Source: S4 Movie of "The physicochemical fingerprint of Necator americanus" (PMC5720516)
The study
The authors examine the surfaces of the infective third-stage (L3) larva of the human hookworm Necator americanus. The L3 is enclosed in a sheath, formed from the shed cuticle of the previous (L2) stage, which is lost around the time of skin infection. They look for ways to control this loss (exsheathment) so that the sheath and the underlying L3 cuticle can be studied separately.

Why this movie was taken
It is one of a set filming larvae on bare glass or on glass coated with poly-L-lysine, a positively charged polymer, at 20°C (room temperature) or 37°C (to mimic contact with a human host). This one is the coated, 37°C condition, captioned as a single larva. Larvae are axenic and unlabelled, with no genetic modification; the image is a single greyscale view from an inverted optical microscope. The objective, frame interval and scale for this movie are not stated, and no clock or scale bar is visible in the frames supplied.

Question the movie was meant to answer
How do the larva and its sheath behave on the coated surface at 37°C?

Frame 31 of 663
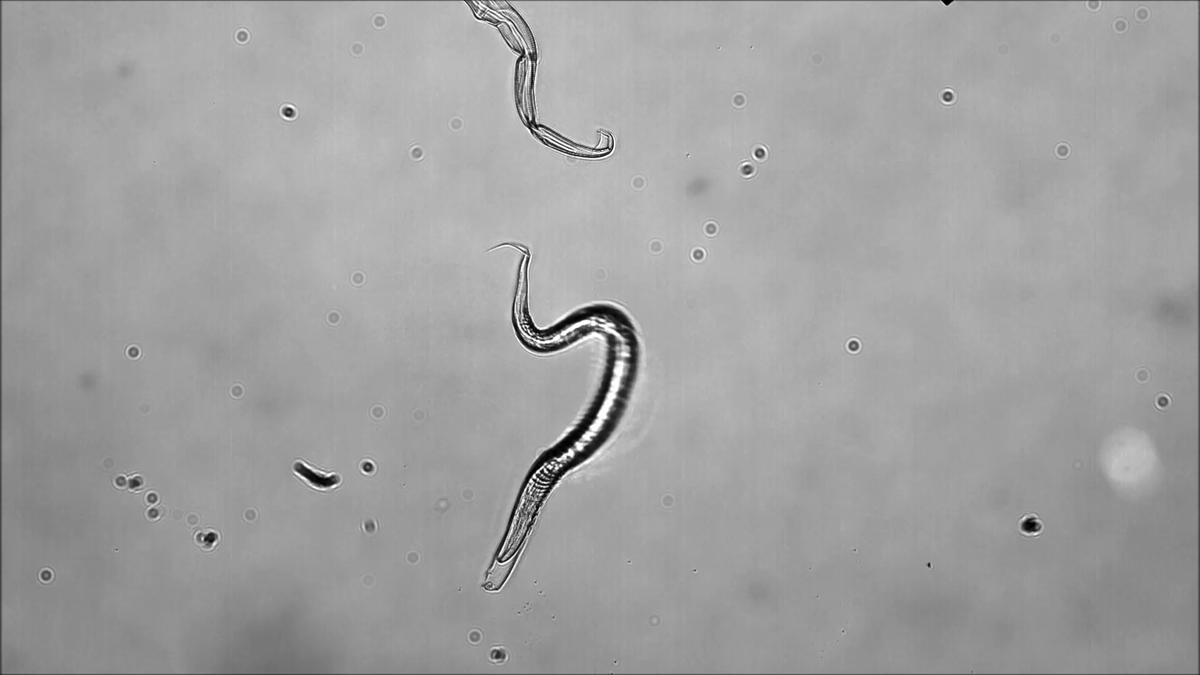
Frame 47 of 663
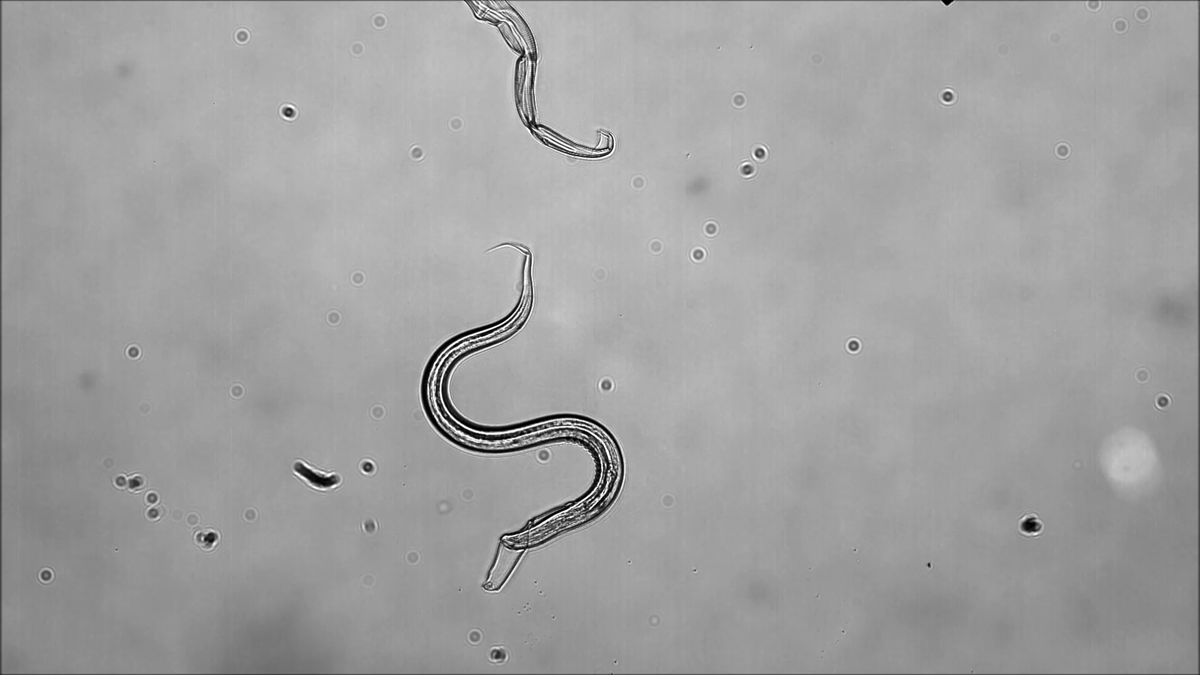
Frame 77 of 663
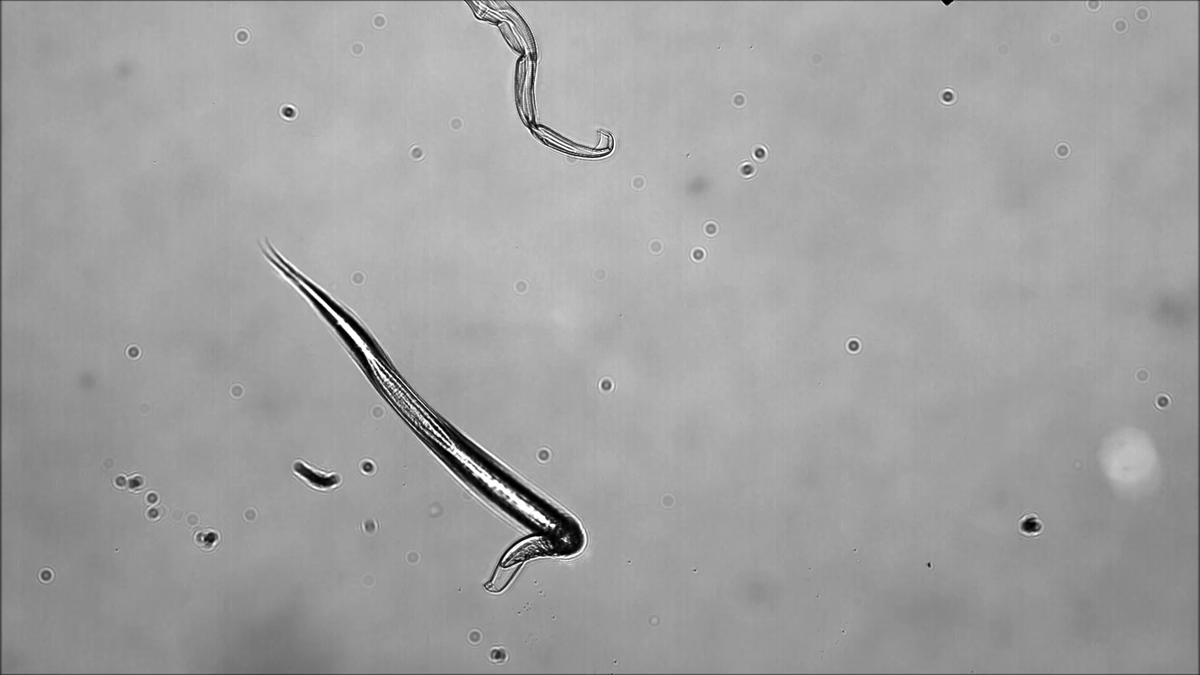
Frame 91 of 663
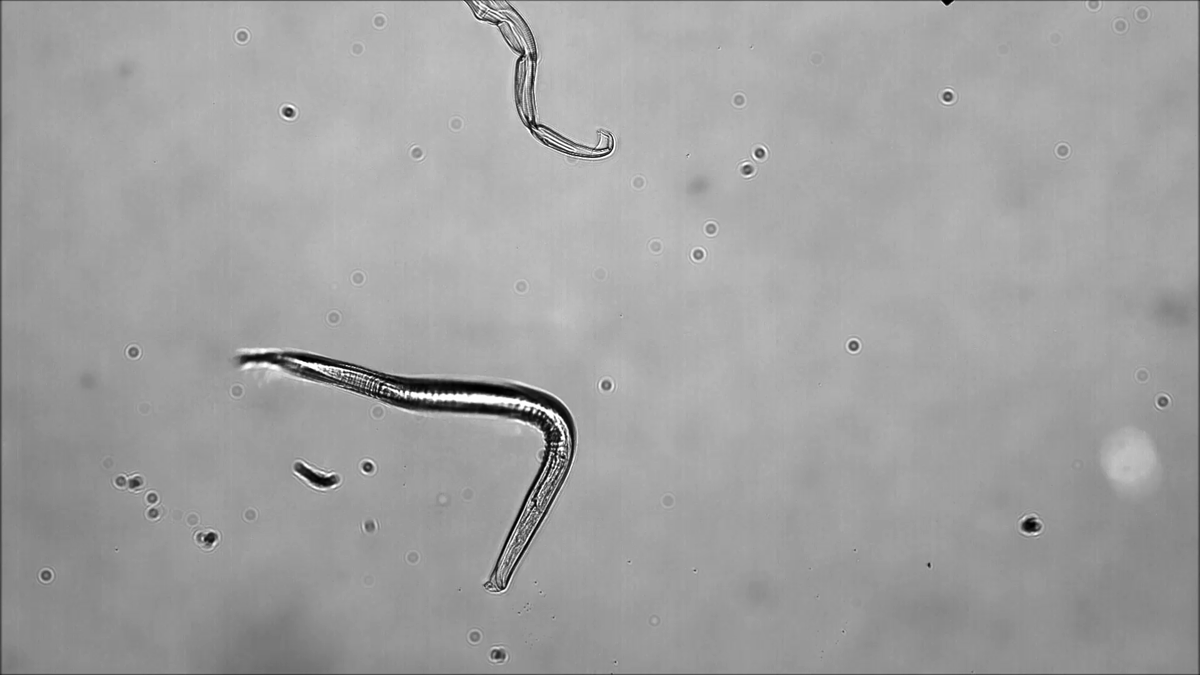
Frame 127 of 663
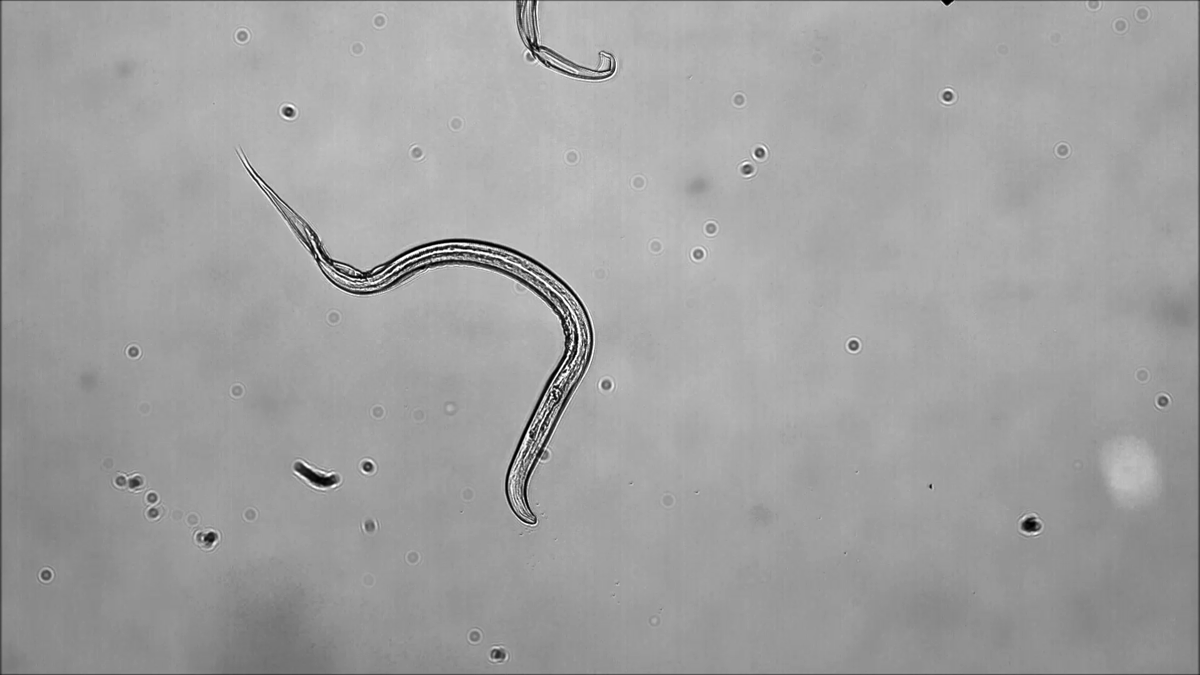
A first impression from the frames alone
The head sleeve stays an open cylinder when vacated, whereas the tail sleeve collapses. When the head withdraws (frames 31-76), the empty sleeve ahead of it keeps two smooth, separated walls. When the tail withdraws (frames 227-397), its sleeve flattens and creases. Two explanations would matter for exsheathment: the front wall of the sheath is stiffer, or water enters freely at the front because the tip is leaky or already open. The finished sheath supports regional mechanics, with a straight, unfolded front tube, a sharply folded stretch behind it and a smooth arch toward the tail (frames 434-661). A stiff front collar could keep the exit open and force bunching to occur behind it. The small distance of head withdrawal and adhesion of the head sleeve to the glass are simpler alternatives.

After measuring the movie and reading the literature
Shed hookworm skin crumples under load, then unfolds
In one filmed hookworm larva the emptied rear of the old skin crumpled as the worm crawled out and changed to a smoother, unfolded shape as the tail left, and other shed skins did not share the pattern of a firm front and a collapsing rear, so a stiffer front end is not supported, although its stiffness was never measured.

Limits first: nothing here measures stiffness, pressure or water flow, and the one width measurement did not show the collapsed sheath widening again. What follows is one main-movie larva plus coarse counts from one other movie.

A hookworm larva backing up inside its sheath leaves an open tube ahead of its head; later, the sheath behind its tail crumples. Both are in the pixels. In frames 37-67 the front sleeve has two smooth walls 16.5-19.5 px apart, against about 22.5 px for the body with sheath. The rear is creased from about frame 113-127, over roughly 300 px by 397. The comparison is unequal: the head retreats only about 48 px, and meanwhile the rear sleeve is smooth too.

The proposed stiffer front is not supported. The mid-sheath holds one folded shape while the tail is inside (correlation 0.99-1.00 with frame 409 over 403-411) and changes as the tail slips out (0.62 at 413, 0.29 at 415), with the stage still. By eye, deep folds give way to a smoother tube; projected width stayed at about 37-36 px in one stretch and fell slightly elsewhere, so this is unfolding rather than demonstrated refilling. The front is itself folded at 397-409 and then springs straight, which a stiff elastic wall could also do. In the mass-exsheathment movie, about 5 of 7 readable finished sheaths, by eye, have a long smooth rear tube and about 4 of 7 a folded front; one shows the reverse of the prediction, though another larva had dragged it. Fronts stood open after 3 of 3 followed exits, a count that fits a firm front as well. The other three movies contain no emptied sheaths in sampled frames.

The better reading, an inference, is that the two ends are loaded differently: with the larva inside, water can change ends; once it emerges, the wall is pulled and replacement water must pass a close fit into a blind tube. Suction is not separated from pulling in the main movie, and at least 2 of 3 S5 exits show the rear widening while the tail is still inside, which weakens a simple plug. Whether the tip already leaked is undecided.

The source paper describes puncture, compression and a thin, wide, anchored sheath. Its Fig 1A, made from this movie, shows the crumpled then smoother sheath uncommented; Figure S3 shows S5 stills. Searches found nothing on sheath collapse, with poor coverage of older work. Ordinary thin-tube mechanics is enough; interest is low.

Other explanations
1. Stiffer front wall: 0.12. For: straight front tube in frames 434-661 and 3 of 3 S5 fronts open after exit. Against: that front is crumpled at 397-409; about 4 of 7 S5 fronts are folded; one sheath has a crumpled front and smooth tail tube, though dragged by another larva. Springing straight is also what a stiffer elastic wall would do, so it is not excluded.
2. Front already open or leaky at withdrawal: about 0.35, compatible with the best reading. For: frayed-looking left wall at 25-31. Against: a rounded end with a particle inside persists in 13-89 and a flap appears only at 107-113.
3. Traction and bending alone, without suction: about 0.45. For: folds at bends; rear widening before exit in S5. It predicts the same release at exit in the main movie.
4. Adhesion of the head sleeve to glass: about 0.2 as contributor. For: tip fixed in 13-95. Against: the front later lifts, folds and straightens.
5. Unequal withdrawal distance (about 48 against about 300 px): a real confound, likely contributor.
6. Imaging artefact: under 0.03 (stage still from 401, walls resolved).

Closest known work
Nearest known, opened: PMC5720516 (source). Same: same event, anterior puncture, tight ring compressing the emerging body, thin wide anchored sheath, and the crumpled and relaxed sheath visible in Fig 1A. Different: the timing of crumpling and unfolding relative to the tail is not described; that description is all that is left as new. PMC10676818 (opened, sheath passages): Necator sheds sheaths at the skin surface; no sheath mechanics. PMC10679320 (opened, keyword search, no match): Haemonchus exsheathment transcriptomics. PMC7023307 (search opening only): nematode leaves its outer sheath on entering an insect. Older exsheathment papers are largely outside this open collection, so absence is weak evidence.

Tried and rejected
Energy-threshold silhouette segmentation failed. Low-threshold width scan was contaminated by dust and stage motion; only its straightened images are used. The cleaner width scan showed no widening at release, reported as evidence against re-opening by width. Patch correlation before 401 is meaningless because the sheath moved; the dip at 521 (0.45 with the final frame) is most likely the worm crossing. Centrelines were hand-placed. S5 sheath counts are by eye, not measured. Modulus, pressure and true cross-section cannot be read from bright field.

